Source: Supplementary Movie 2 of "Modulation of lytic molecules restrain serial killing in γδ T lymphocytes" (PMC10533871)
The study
The authors expand Vγ9Vδ2 T cells from human donor blood with zoledronate and IL-2, place them with tumour cells in microwells, and follow individual T cells by time-lapse microscopy.

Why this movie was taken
It gives examples of individual γδ T cells co-cultured with A498 kidney carcinoma targets. Targets stably express a dual reporter, normally cytosolic and excluded from the nucleus: mCherry (red) can enter the nucleus after granzyme B cleavage, GFP (green) after caspase-8 cleavage. T cells are unlabelled; arrows mark some in brightfield. Three rows (a–c) each show one hexagonal well, brightfield left, red/green fluorescence right. Rows play one after another (b from about 21 s of video, c from about 53 s). Assay: one image every 3 min for 16 h, 10x objective; the printed clock is h:min:s and runs separately for each row; playback is slowed in places. Wells are probably the 80 µm wide type. T cell expansion day and phosphoantigen (HMBPP) treatment are not stated. The printed row labels are the authors' classification.

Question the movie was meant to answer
What do individual γδ T cells do over the assay, and what happens to the target cells sharing their well?

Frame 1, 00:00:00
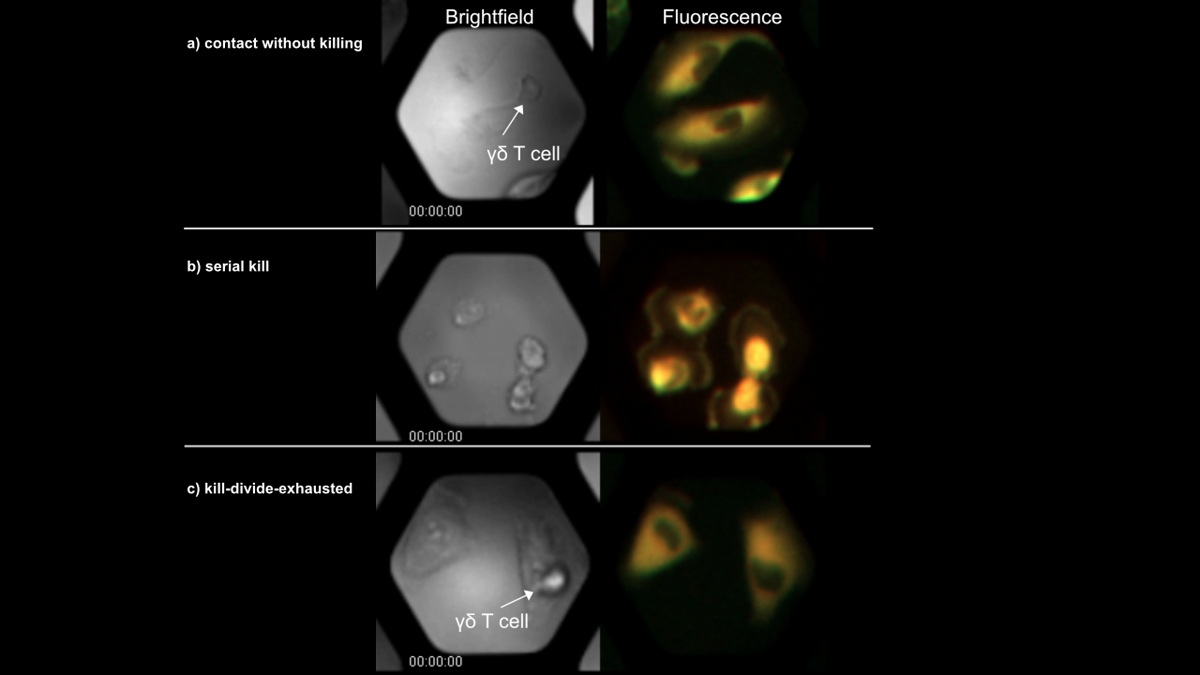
Vγ9Vδ2 T cells are innate-like killers. In other work, their receptor senses butyrophilins (BTN3A1/BTN2A1) altered by phosphoantigen inside stressed or tumour cells, and NKG2D adds stress-ligand recognition. A triggered cell can kill by two routes: perforin lets granzyme B into the target within minutes, while FasL or TRAIL engages death receptors and activates caspase-8, usually more slowly. The A498 reporter separates them, since mCherry entering the nucleus reports granzyme B and GFP entering reports caspase-8. Each microwell confines a few cells, so one T cell's successive encounters can be followed.

At time zero most targets appear alive and uncleaved. In wells a and c they are spread, with both reporters in the cytoplasm around clearly dark nuclei. In a, the marked T cell is small, with a drawn-out shape suggesting crawling, close to the central target. In c, a compact, refractile T cell sits against one of two targets, yet that target's nucleus remains dark, so contact has not visibly delivered a lethal signal. In b, four targets have thick, bright bodies with thin spread margins, perhaps because they are still attaching; in the two brightest, overlying cytoplasm could hide nuclear exclusion. No T cell is marked there. The row labels are outcomes still to be tested.

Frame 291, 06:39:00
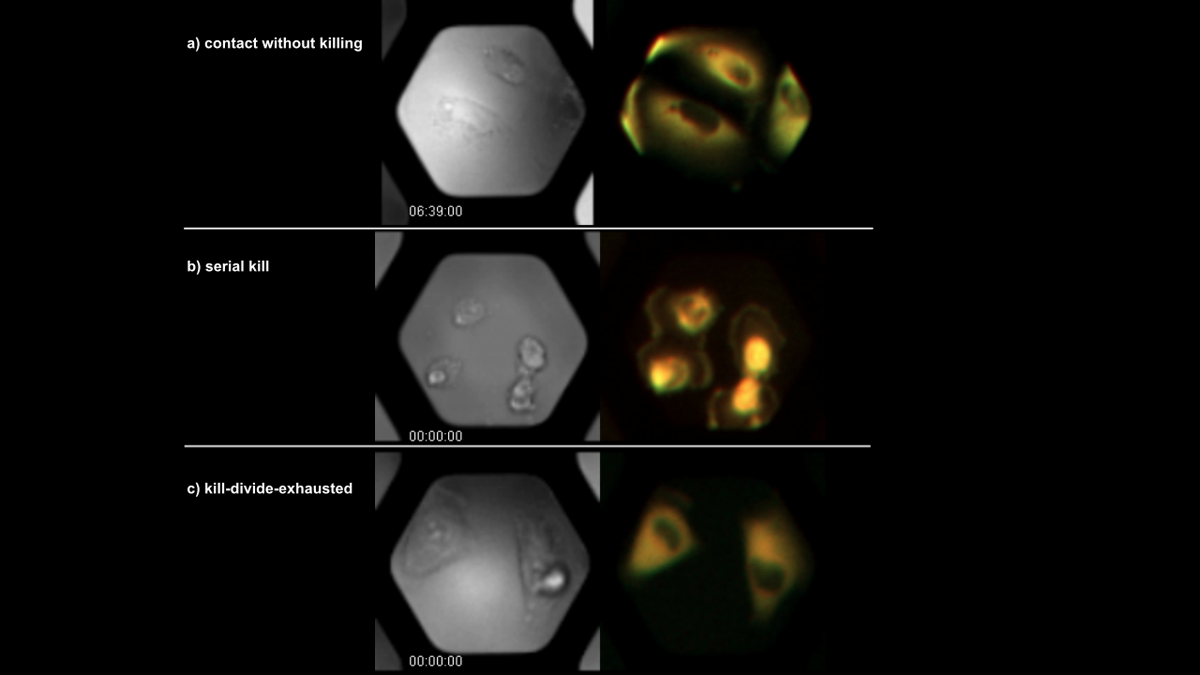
In well a, the γδ T cell is probably patrolling rather than committing to a kill. An unlabelled, refractile cell, most likely the marked one, lies over the central target at 12 min. It then appears rounded at the well wall by 1:48, low along that wall at 3:24, and beside the upper target at 5:03. By 6:39 I cannot place it; it may have flattened or be hidden at the wall. Such changes of position argue against one long-lasting synapse, although brief contacts could fall between these views.

The targets stay healthy: they spread and crawl along the walls, and their nuclei still exclude both reporters (the mCherry fringe on some nuclear edges is probably channel offset). Neither granzyme B nor caspase-8 activity is therefore detectable after more than six hours. Contact alone has not sufficed, perhaps because receptor or NKG2D signalling stayed below threshold, inhibitory receptors dominated, or this T cell carries little lytic cargo; the movie cannot separate these. Wells b and c have not started playing.

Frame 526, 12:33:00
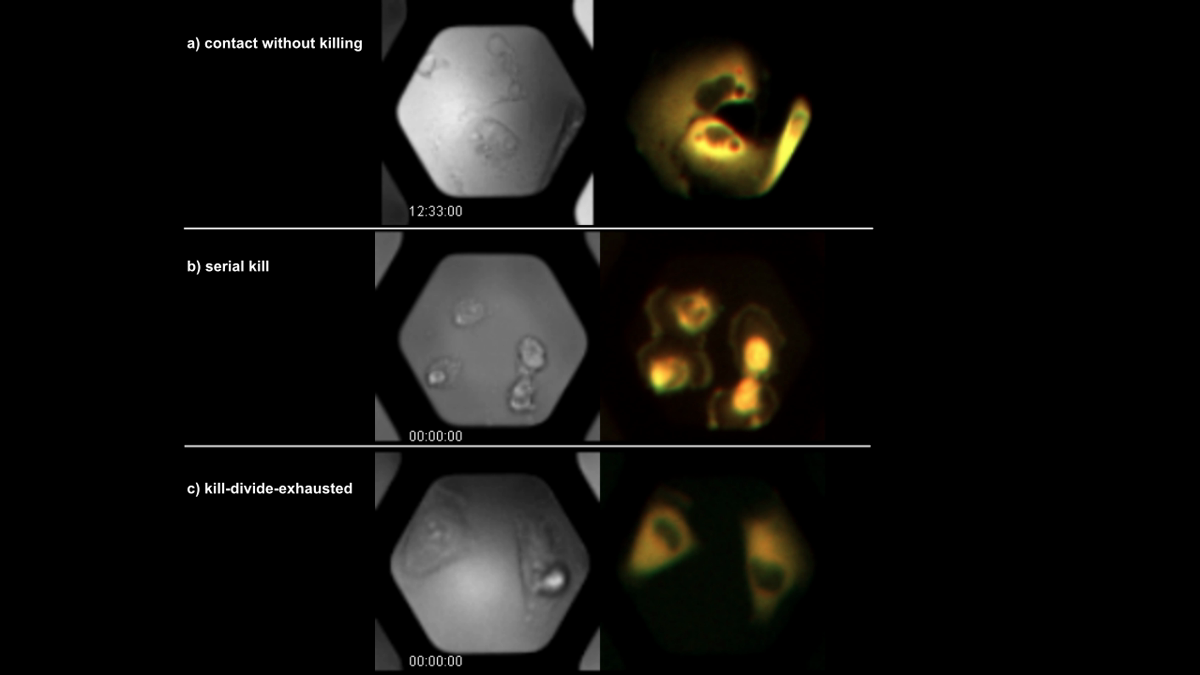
The γδ T cell in well a divides, so its failure to kill is not simply the passivity of a dying or inert cell. By 7:42 it has rounded up beside the upper target, as cells do in mitosis, and the absence of matching reporter signal identifies it as the unlabelled lymphocyte. At 8:06, where the authors begin marking division, two daughters sit together, and by 8:39 they have apparently moved apart. Its cycle was probably started by the earlier zoledronate and IL-2 expansion, although stimulation in the well could have contributed.

More potential killers still produce no detectable killing by 12:33. Small unlabelled cells lie near the targets, two of them at 9:42, but I cannot follow each daughter reliably. The two central targets migrate around the well and keep largely reporter-excluding nuclei. The third is pressed against the wall for much of this time, but when it spreads, at 8:54–9:42 and again at 12:00, its nucleus is also dark to both reporters, so none of the three shows granzyme B or caspase-8 activity. Small reporter-excluding spots beside the nuclei, clear from 10:00, are probably vacuoles or lipid droplets; they do not indicate reporter cleavage. Wells b and c remain paused.

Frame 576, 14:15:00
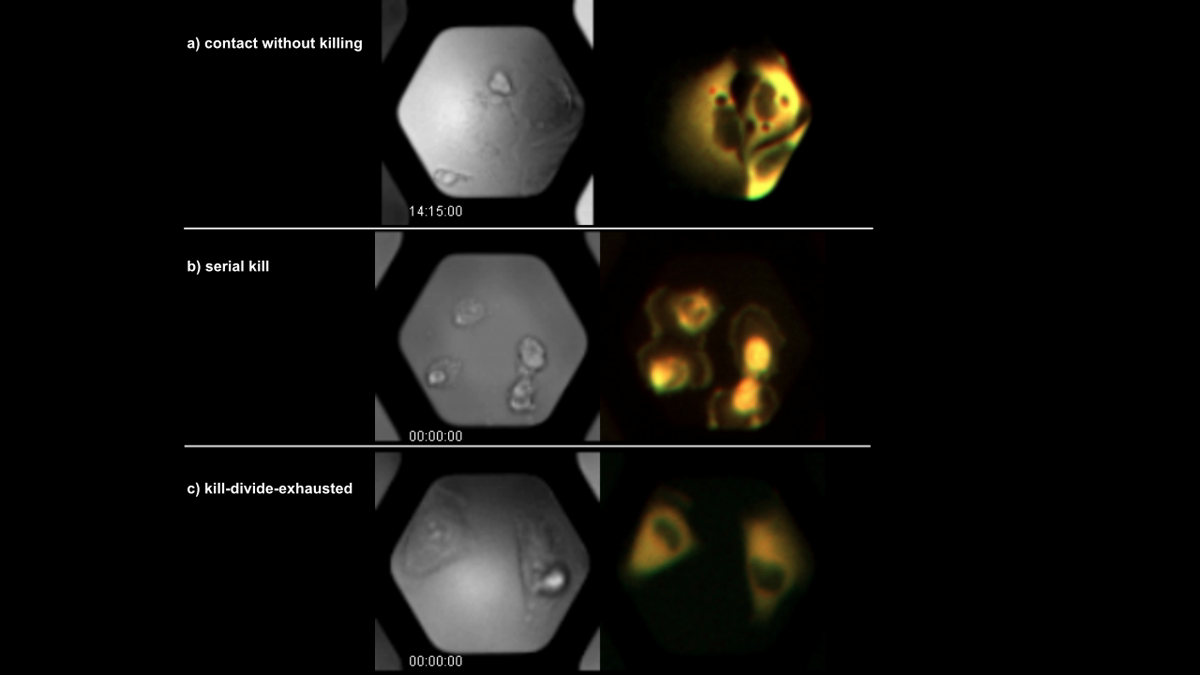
The γδ T cells in well a remain motile and non-lethal about six hours after the division. By 14:15 two small unlabelled cells are distinct, plausibly the daughters: one lies at the upper edge of the large left-hand target, beside the gap between targets, and the other at the wall near that target's thin margin. Small cells occupied other places at 12:33 and 13:12, which suggests continued crawling with only transient contacts, though I cannot link identities across these views.

The targets behave as living, adherent cells. The central one migrates to the opposite wall and flattens there. The third, squeezed against the wall for most of this interval, has spread again by 14:15 and shows what is probably its nucleus as a dark oval, so it still appears uncleaved. No nucleus fills with mCherry or GFP, which argues against detectable granzyme B or caspase-8 activity in any of the three. Division has evidently not unlocked killing here; in T cells generally, proliferation and lytic degranulation can be uncoupled. Wells b and c remain paused.

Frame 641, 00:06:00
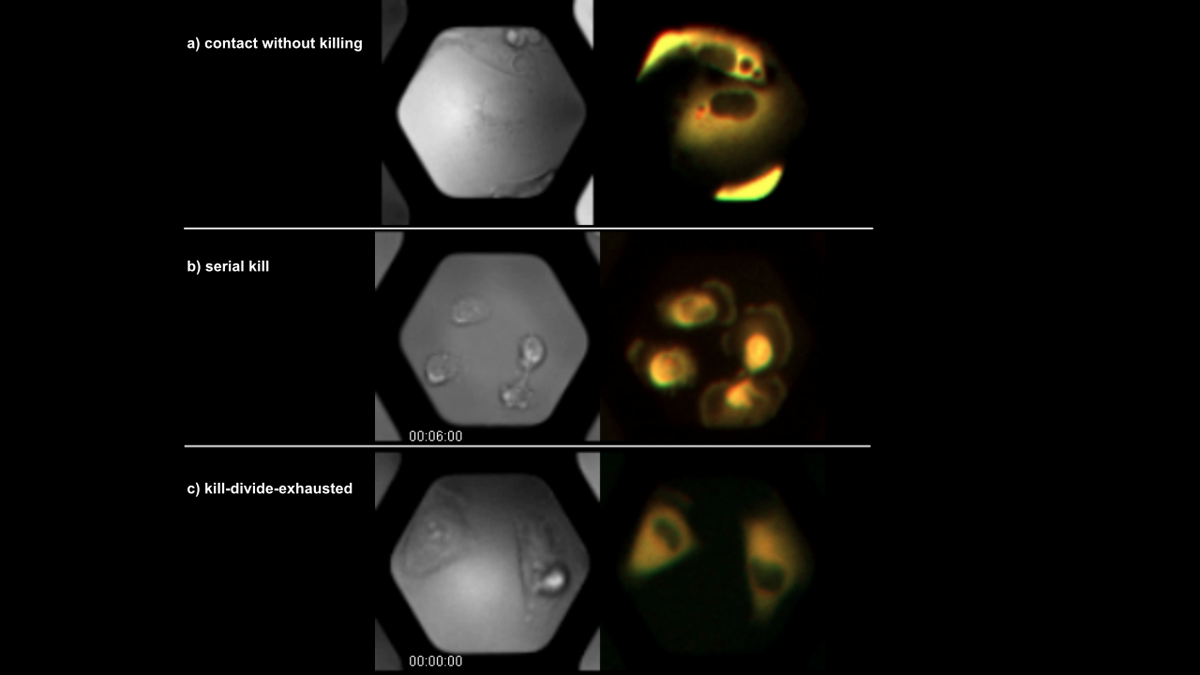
The γδ T cells in well a reach the end of the 16 h assay still motile and without detectable killing. Small refractile cells occupy different parts of the wall between views, two of them together at 15:45, and one is beside the upper target at 16:00. The central and upper targets keep dark, reporter-excluding nuclei as the upper one crawls along the wall. The third is pressed into a thick crescent that again hides its nucleus, so its last clear negative reading remains 14:15. Survival here therefore reflects repeated, ineffective encounters rather than absent T cells, although slower death after 16 h remains possible.

Well b now begins. Within 6 min the upper target's thin margin shifts to its opposite side and the lowest spreads more broadly, so these are live cells extending and retracting lamellipodia, supporting recent attachment. A thin strand joins the right-hand pair, perhaps a retraction fibre or a stretched T cell. The bright nuclei remain unreadable, so no kill can be called. Well c is paused.

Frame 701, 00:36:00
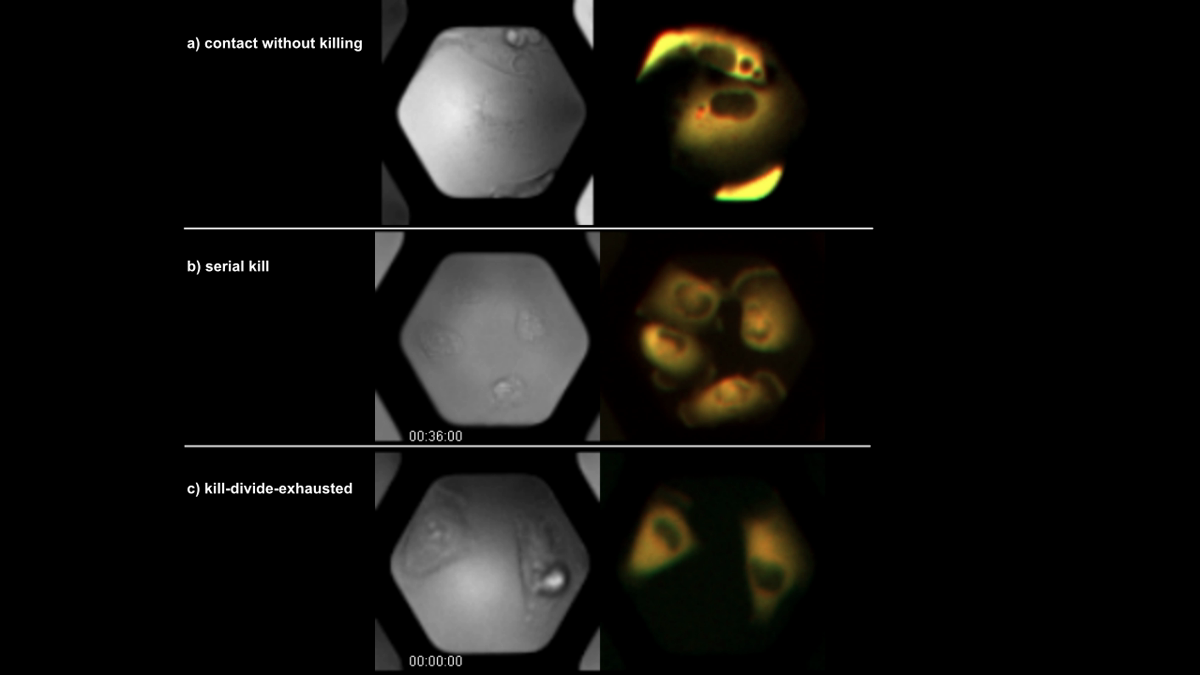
The A498 targets in well b are settling and flattening onto the substrate, with no detectable killing yet. Over 30 min their rounded, refractile bodies lose relief in brightfield and their dense reporter signal spreads thinner, although focus drift may add to the loss of contrast. Their lamellipodia are not fixed: the upper target's thin margin swings from its right side over the top to its left by 21 min, while the left target's moves from its upper edge to its lower right by 27 min. Such roving protrusion, usually driven by Rac and Arp2/3 actin assembly, suggests cells that have not yet settled on one direction.

The strand joining the right-hand pair thins as the two cells spread, is barely visible at 30 min and is gone by 33 min, favouring a cell–cell tether or retraction fibre over a T cell. Curved dark zones begin to outline nuclei, most clearly in the upper and left targets, but exclusion remains incomplete to the eye. Neither reporter obviously fills a nucleus, and I cannot identify a T cell.

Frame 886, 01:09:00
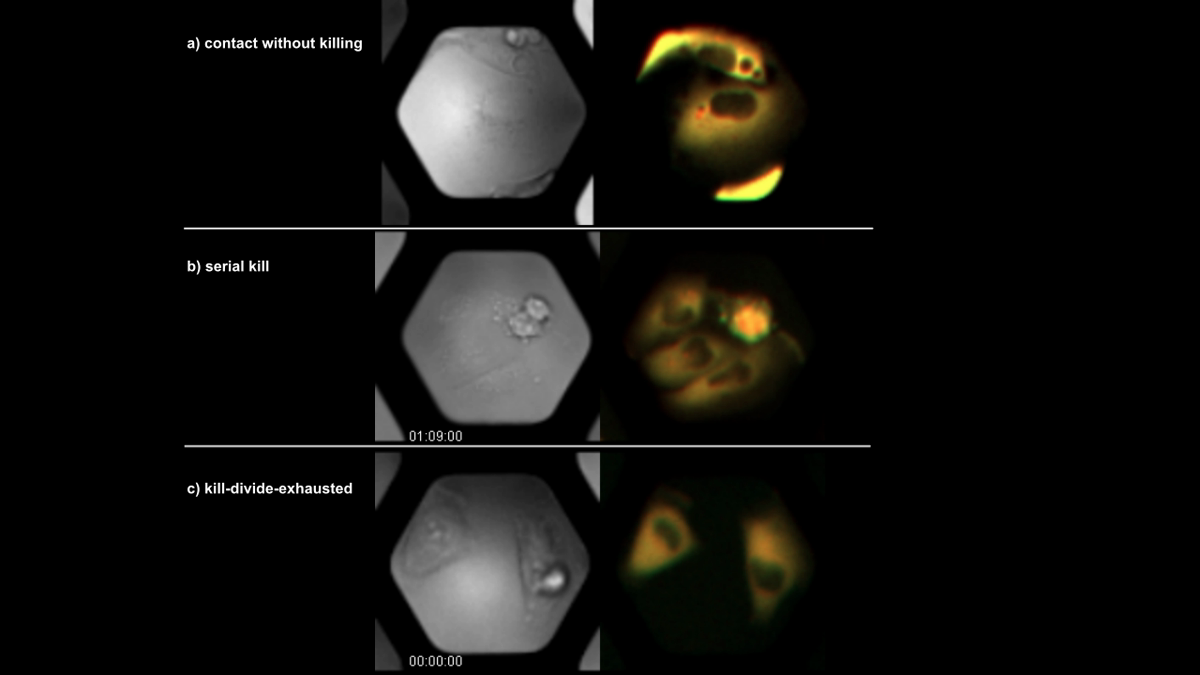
The γδ T cell in well b makes its first kill, quickly enough to point to perforin and granzyme B, and the reporter agrees. It appears at the well wall by 51 min and lies over the right-hand target at 57 min. At 1:03 it is compact against that target, which is drawing inward while its nuclear region is still a little darker than the cytoplasm in both reporters. At 1:06, where the authors score granzyme B, mCherry has filled that region completely while GFP still dips there by about a tenth. Thickening cytoplasm would raise both reporters together, so this difference supports mCherry entry without matching caspase-8 cleavage.

By 1:09 the target has collapsed into a dense, lobed ball, leaving small fragments where it had spread, and the unlabelled T cell is still attached. Such collapse is typically driven by caspase-3 activating ROCK1 and actomyosin, downstream of granzyme B. Contact to collapse took about 12 min, unlike the hours of ineffective encounters in well a.

The other three targets have flattened, and their nuclei now read as dark and uncleaved, so the hit is confined to the contacted cell.

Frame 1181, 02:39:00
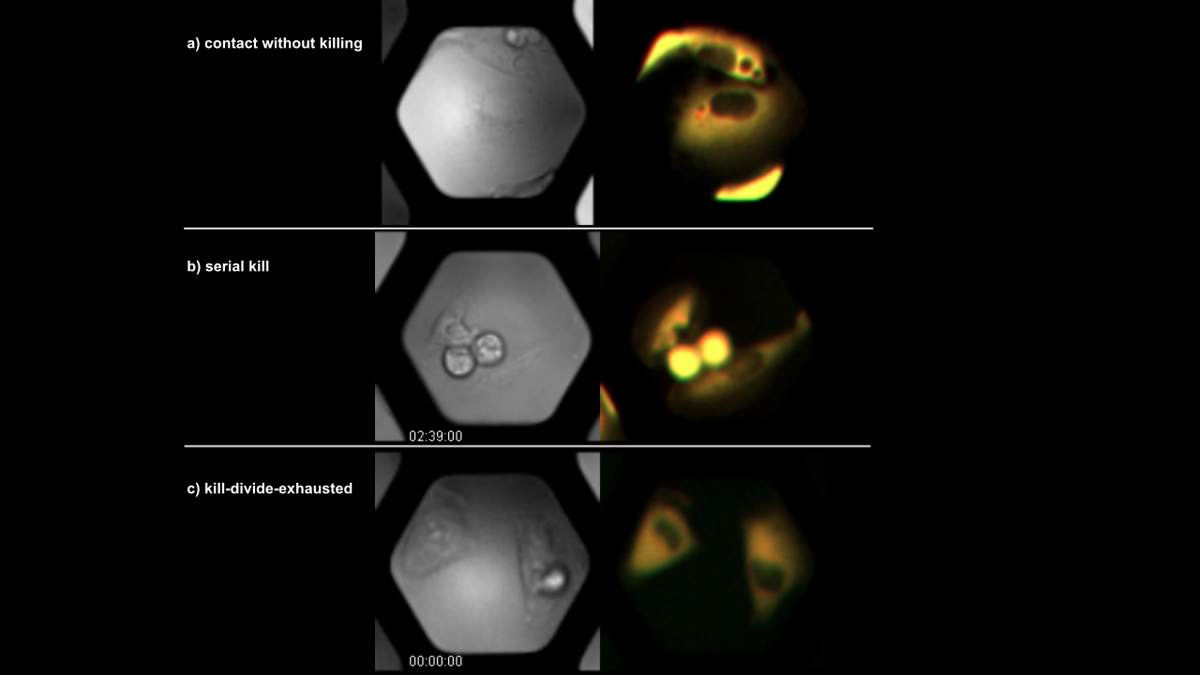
The γδ T cell in well b kills a second and then a third target, so one effector delivers repeated lethal hits, and the third does not look like a pure granzyme B death. It stays attached to the first corpse for at least 45 min, and the pair moves onto the neighbouring central target, perhaps because the crawling T cell tows the corpse. That target's nucleus is still dark at 1:39. Its nuclear region has filled by 1:54–1:57, as the authors score granzyme B, 48 min after kill 1, although the corpse's glare hinders channel separation. By 2:00 it has pulled in from its footprint.

The T cell next sits as an unlabelled body in a notch of the upper-left target. That nucleus is dark at 2:09, but by 2:36 mCherry and GFP both cover its region as the cell retracts, and the authors score kill 3 as double positive, 42 min after kill 2. Granzyme B and caspase-8 may both have acted, perhaps because death ligands were added to granules; nuclear envelope rupture or thickened cytoplasm could look alike. In NK cells, granzyme B alone did not appreciably activate caspase-8 (PMC6092488), and serial killers use death receptors for their final kill (PMC12064871).

Both earlier corpses are smooth spheres by 2:39 yet keep bright reporter, suggesting no gross membrane leakage. The lowest target keeps a dark nucleus and stretches to the wall; proximity to corpses alone has not triggered its reporter.

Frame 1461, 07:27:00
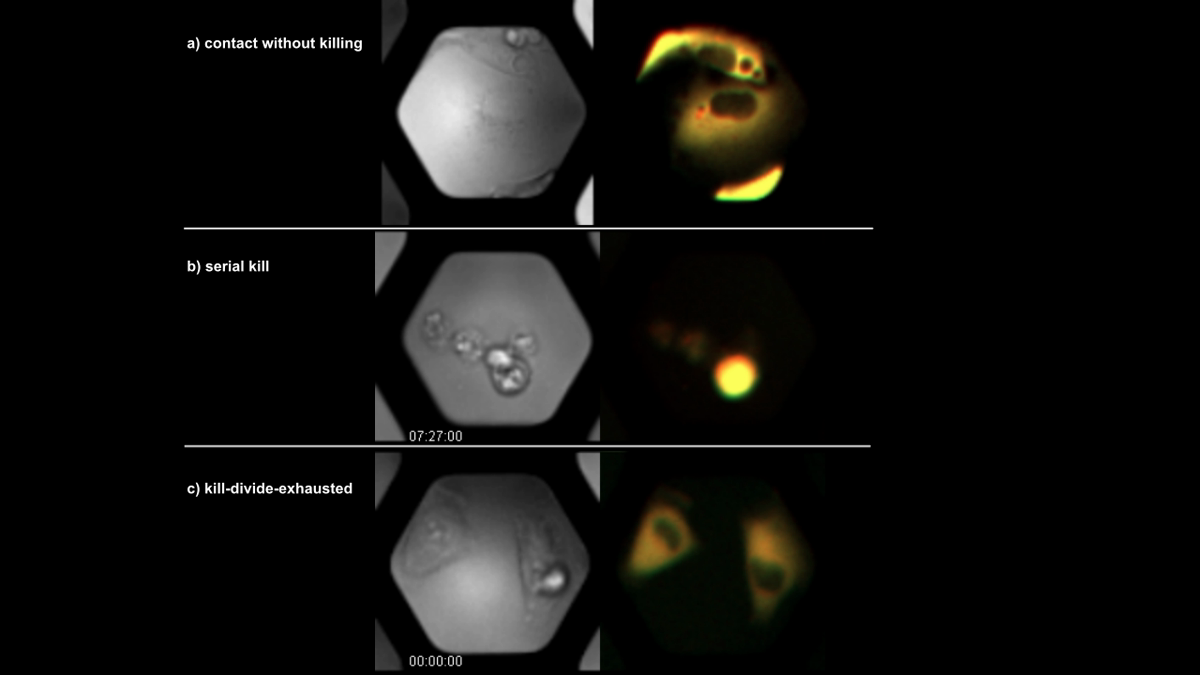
The γδ T cell in well b divides between the third and fourth kills, so serial killing and proliferation coexist in one lineage. The third target rounds up by 2:45, 9 min after its hit. The T cell stays among the corpses, becomes a still sphere from about 4:18, and between 5:06 and 5:12 is replaced by two smaller bodies without reporter, as expected for dividing lymphocytes.

The fourth target stays spread beside the corpses with a dark nucleus through 5:03, supporting the view that neighbouring death does not trigger the reporter. By 5:24 the new pair has moved to it, and by 5:36 a highly refractile T cell lies on it while warm signal fills its nuclear region, scored as granzyme B; it balls up by 5:48. A daughter therefore probably killed within about 25 min of division, though I cannot tell which, or whether both took part. Four hits in about 4.5 h imply that lytic cargo survived three kills and a division, though resynthesis versus reserve cannot be told. In human CD8 T cells, lytic granules can split unevenly between daughters (PMC7867409).

The corpses then leak. One swells and fades at 3:00–3:06, the third by 6:12 and another by 7:18, about 1–6 h after their hits, probably through secondary necrosis. The newest corpse still retains its reporter, with T cells apparently attached.

